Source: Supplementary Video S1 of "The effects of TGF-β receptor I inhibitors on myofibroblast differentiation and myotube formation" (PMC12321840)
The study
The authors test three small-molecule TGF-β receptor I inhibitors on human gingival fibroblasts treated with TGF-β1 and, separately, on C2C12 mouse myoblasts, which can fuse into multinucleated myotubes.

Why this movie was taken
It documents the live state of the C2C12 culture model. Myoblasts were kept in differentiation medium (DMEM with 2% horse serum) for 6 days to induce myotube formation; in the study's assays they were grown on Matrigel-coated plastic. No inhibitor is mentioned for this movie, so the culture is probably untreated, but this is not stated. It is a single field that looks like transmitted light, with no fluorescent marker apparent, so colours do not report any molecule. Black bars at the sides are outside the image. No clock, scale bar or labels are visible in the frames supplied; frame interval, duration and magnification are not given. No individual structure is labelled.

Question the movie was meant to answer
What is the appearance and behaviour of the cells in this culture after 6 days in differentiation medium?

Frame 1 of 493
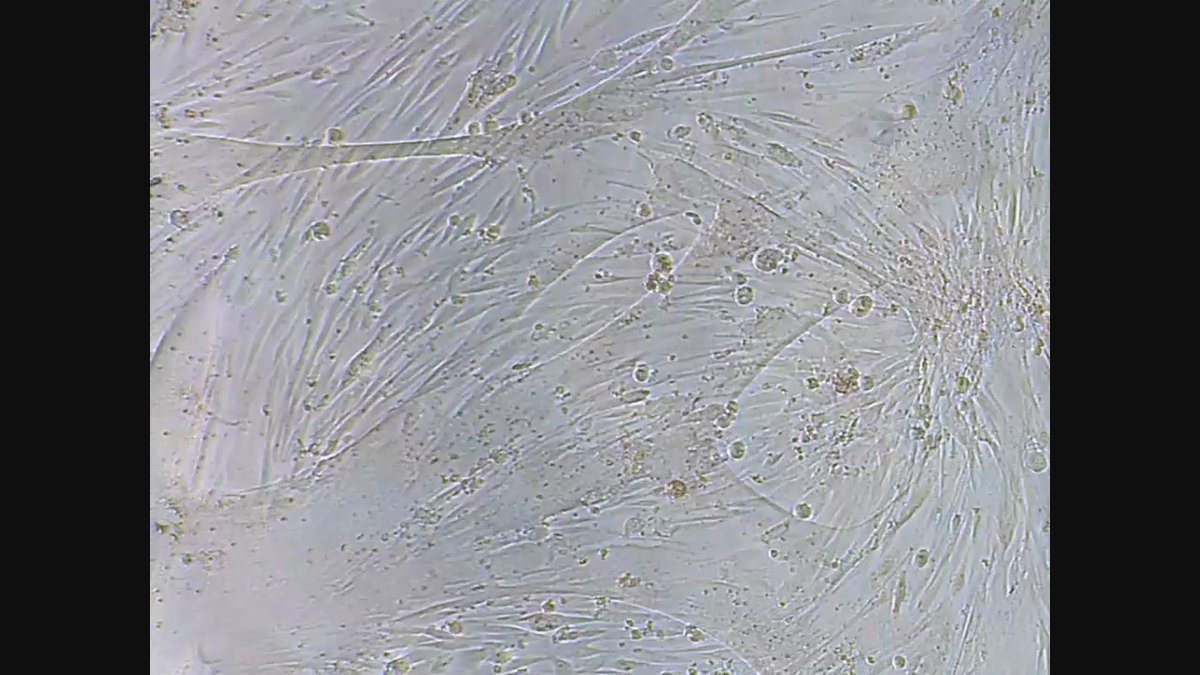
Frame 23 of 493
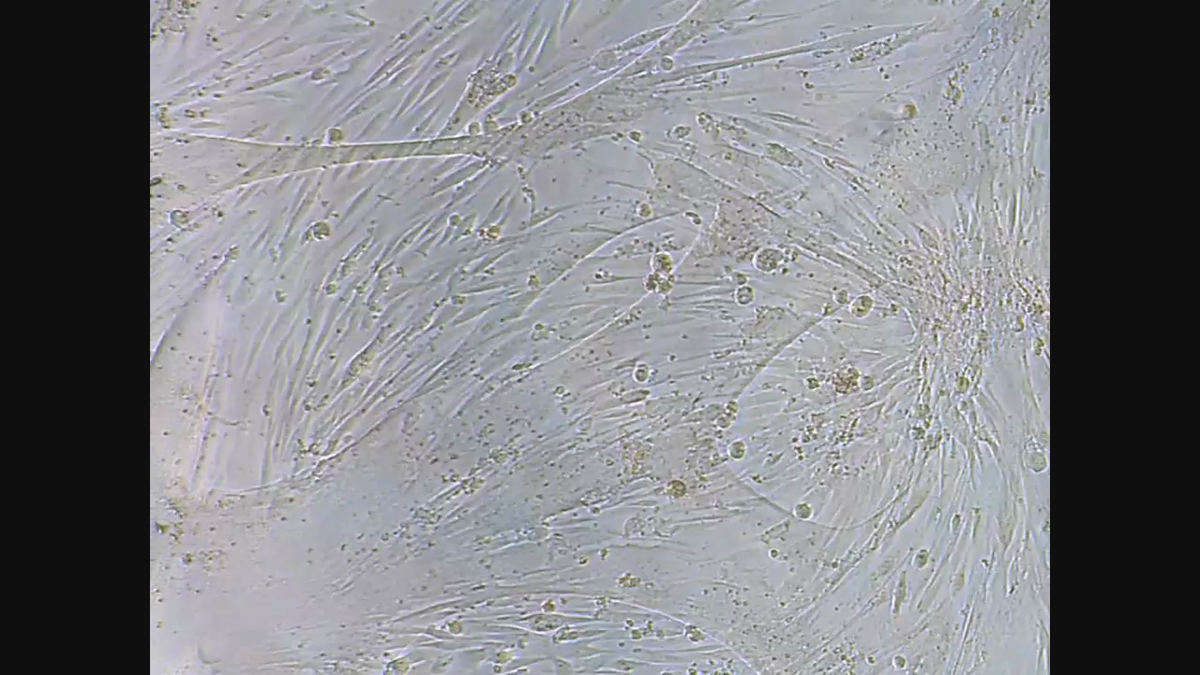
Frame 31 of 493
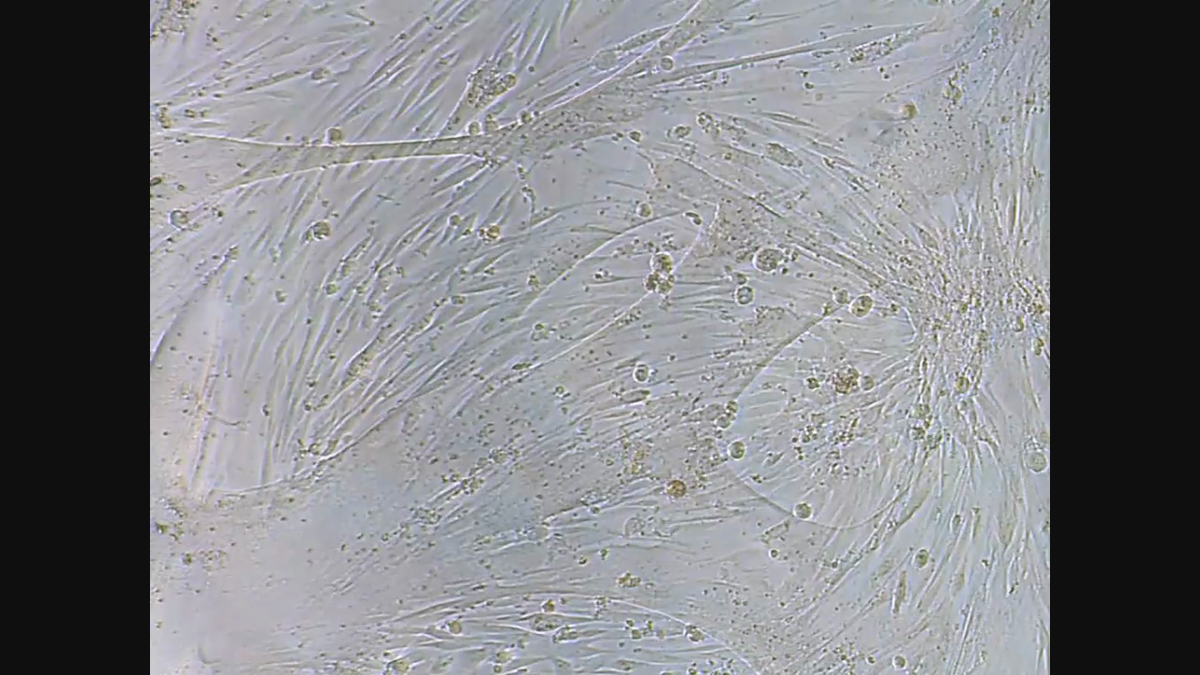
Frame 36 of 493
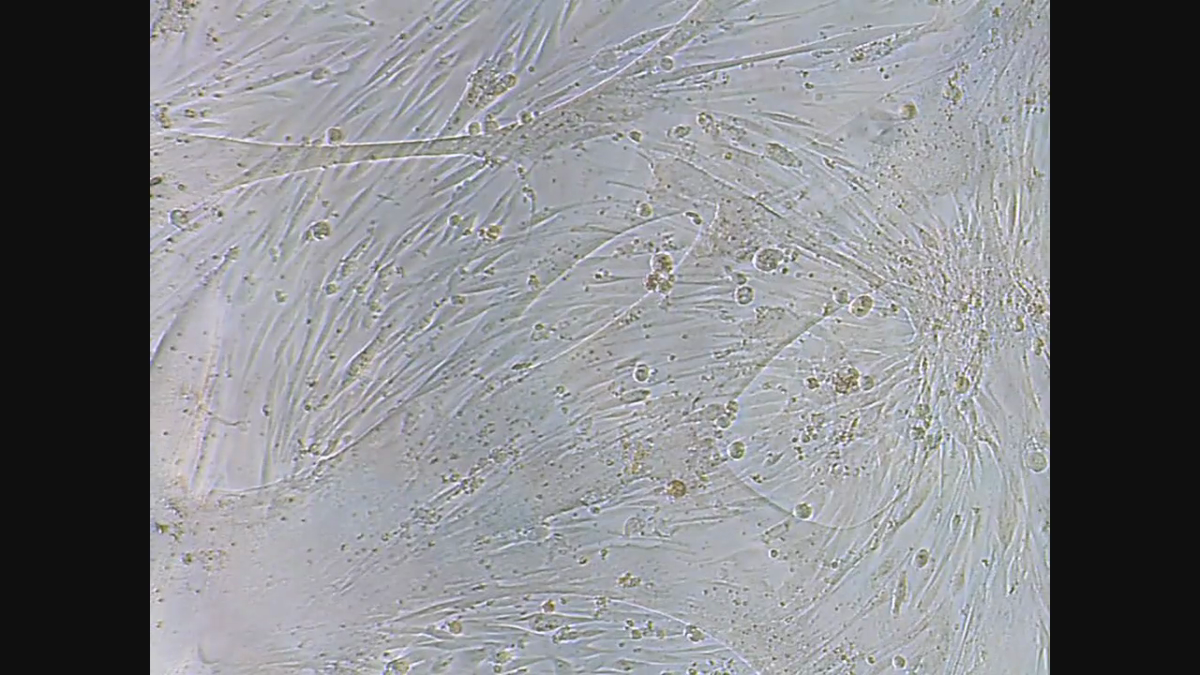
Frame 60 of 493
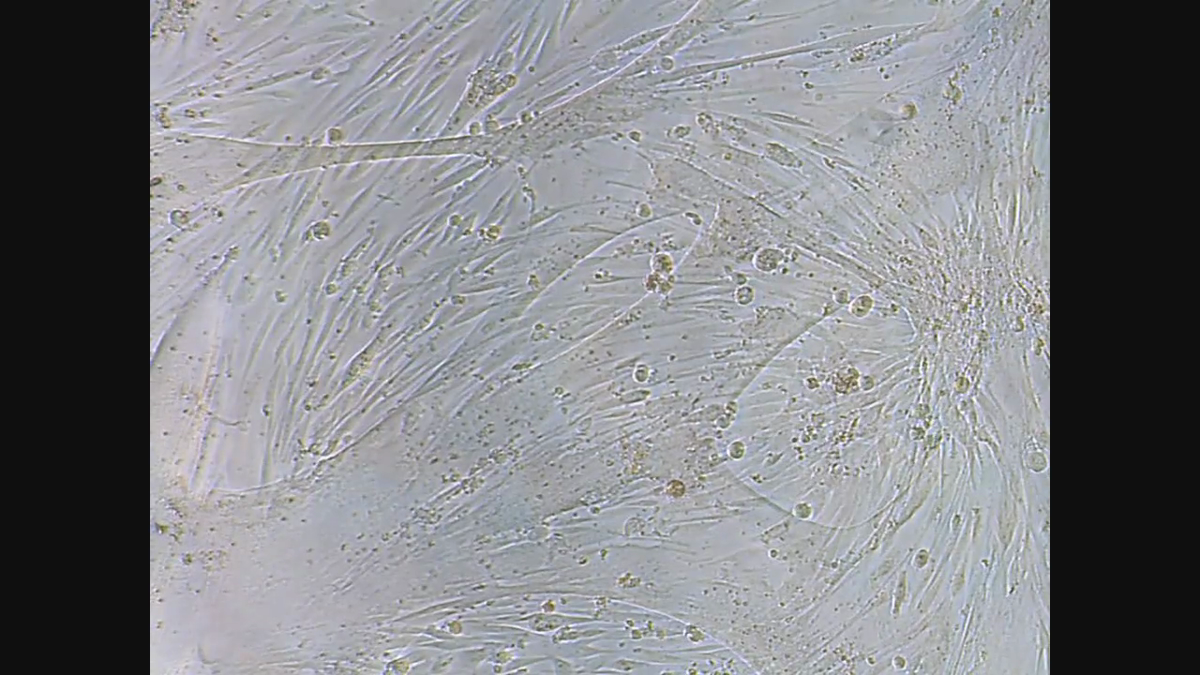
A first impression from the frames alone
Three separated regions beat in step while much of the tissue between them stays still. Frames, as measured in the notes: all three regions pull inward within a few frames of each other in about 41 beats, and none is seen to drop out or drift out of phase. Many slender cells between them hardly move. Established: cultured rat myotubes can fire nearly together, either as branches of one cell or as electrically coupled cells (PMC5095645). Inference: the contractile tissue may be one very wide, flat, branched syncytium that is hard to see in transmitted light, or several myotubes that share a trigger. A purely mechanical relay seems less likely because the intervening cells carry little displacement, but it is not excluded. The background does not mention any coordinated beating.

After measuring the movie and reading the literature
Distant muscle patches twitch together, linked by motion
In one film of mouse muscle cells, three patches that look far apart twitched together on all 41 beats, and motion tracking found weaker movement joining them into one branching area beside cells that stayed still; whether that area is one cell or several was not tested.

What could not be tested comes first: the movie has no calcium, voltage or stain, and the paper has no second movie. The trigger, and whether the beating area is one cell or several, remain untested.

Cultured muscle cells fuse into myotubes that can twitch without nerves. The authors filmed a day-6 C2C12 culture to show this, and the caption says so; the text does not describe how the twitching is organised.

The first reader saw three distant patches beating in step. That holds: the fan, centre and upper-right patches share 36/36 beats in frames 46-475, 4/4 earlier and 1/1 later, 41/41 in all, with correlations of 0.96-0.99. Two early beats show onset spreads of 2-3 frames. Intervals vary (CV 0.26), so agreement by chance is very unlikely. Still areas move 0.04-0.05 pixel, and patches pull in different directions, which excludes vibration. At the edges the match is not perfect: 34/36 at the left edge and 33/36 at the lower left.

The patches are not truly separate in motion. Weaker movement joins them into one branching territory, 42% of the field at 0.10 pixel. The bridges recur in both halves of the movie and at three analysis windows, while rest-only nulls do not bridge above 0.023 pixel. The bridge to the right patch is weak, 0.10-0.15 pixel, barely above local noise, and might be dragged tissue. Several shortening hubs argue against one hub pulling all the rest, although outlying sites relax late, as dragged tissue could.

I infer a shared electrical excitation, through one branched syncytium or several joined myotubes; the movie cannot separate these. Figure 4 shows mostly discrete myotubes, which counts against a field-wide cell.

The beats also follow a fixed order. The bottom leads the top in 35/35 beats, which a row-by-row camera could produce. But within the same rows the right leads the left in 35/35 beats, and in 34/35 without the left edge, which such a camera could not produce. Waveform differences could, so I claim neither conduction nor a speed.

The kind of behaviour is known. The nearest paper describes mouse primary myotube islands joined by filaments that become synchronous in 9 of 9 cultures; rat myotubes do something similar, with the same two explanations. In C2C12, exciting one myotube left its neighbours silent in one example. What is left as new is a motion map of one early C2C12 field.

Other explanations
1. Mechanical relay from one contracting hub (about 8%). For: mid, left-edge and lower-left sites relax 0.7-1.3 distinct frames later than the fan, as passively stretched tissue could. Against: several shortening hubs and near-simultaneous upstrokes. Likely true for outer parts only.
2. Independent myotubes at similar rates by chance (<1%). Against: 41/41 shared beats with interval CV 0.26.
3. Shared outside trigger, electrical or flow (about 5%). Methods describe no stimulation and the caption says spontaneous; irregular intervals do not look like a stimulator. Not strictly excluded.
4. Vibration, focus or compression artefact (<1%). Against: still areas and differing pull directions.
5. For the timing order only: rolling-shutter readout. It fits the vertical part (bottom leads, fixed sign, under one frame). Test run: the within-row left-right order in 35/35 beats (34/35 without the left edge) came out against rolling shutter as the whole cause. The remainder may be waveform differences, passive drag or true conduction; without clock or scale I cannot choose and give no speed.

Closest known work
Nearest: PMC6190753 (opened, selected passages). Primary mouse myotubes on a dense electrode array form functional networks, active islands joined by lower-amplitude filaments; spikes become synchronous across the culture in all 9 cultures, travelling about 0.2 m/s; it cites Nag and Foster 1981 that most myotubes contract in unison at about 14 days. Same: separate-looking islands acting together without nerves. Differs: primary cells, electrical readout, synchrony shown at 31 days (also seen earlier). Left as new here: a motion map of the same arrangement in one day-6 C2C12 field.
PMC5095645 (opened, selected passages): rat myotubes fire in apparent synchrony over 0.8 x 0.8 mm, ascribed to one branched myotube or to incompletely fused, coupled ones. Same two explanations; the first reader's citation is accurate.
PMC5593883 (opened, selected passages): exciting one C2C12 myotube did not excite its neighbours, in one example field. Mildly favours true continuity here.
PMC7854756 and PMC7854724 (opened, selected passages): TGF-beta signalling limits fusion; blocking it gives large branched syncytia (primary cells) or more C2C12 fusion. No inhibitor is named for this movie.
PMC10427763 (opened): nothing on spontaneous synchrony in the passages found. PMC4650824 (search result only): C2C12 myotubes rarely contract robustly under usual conditions.

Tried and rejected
Vibration or drift: rejected by still areas. Chance synchrony: rejected by 41/41 shared irregular beats. The word 'separated': rejected for motion, since bridges repeat at three window sizes and in both halves and are absent from the nulls; the right-hand bridge stays weak. Rolling shutter as the whole cause of the timing order: my first report leaned on this, and the within-row test went against it, so it is now only a partial cause. Conduction: not accepted, because waveforms differ between places and frames are duplicated. Correlations near -0.9 are not antiphase: sign is arbitrary, and these sites follow the same beats with slower relaxation. Automatic peak counts of 32-35 in the main patches miss small peaks; mid-level crossings give 36. Unmatched beats at left edge (2/36) and lower left (3/36) are reported as found; I cannot exclude real dropouts there. Extra crossings: one each at fan left and centre left, not explained. The jump at frame 251 fits an encoder key frame (inference) and frame 476 is a nearly uniform brightness drop. Searches cover titles and abstracts only.

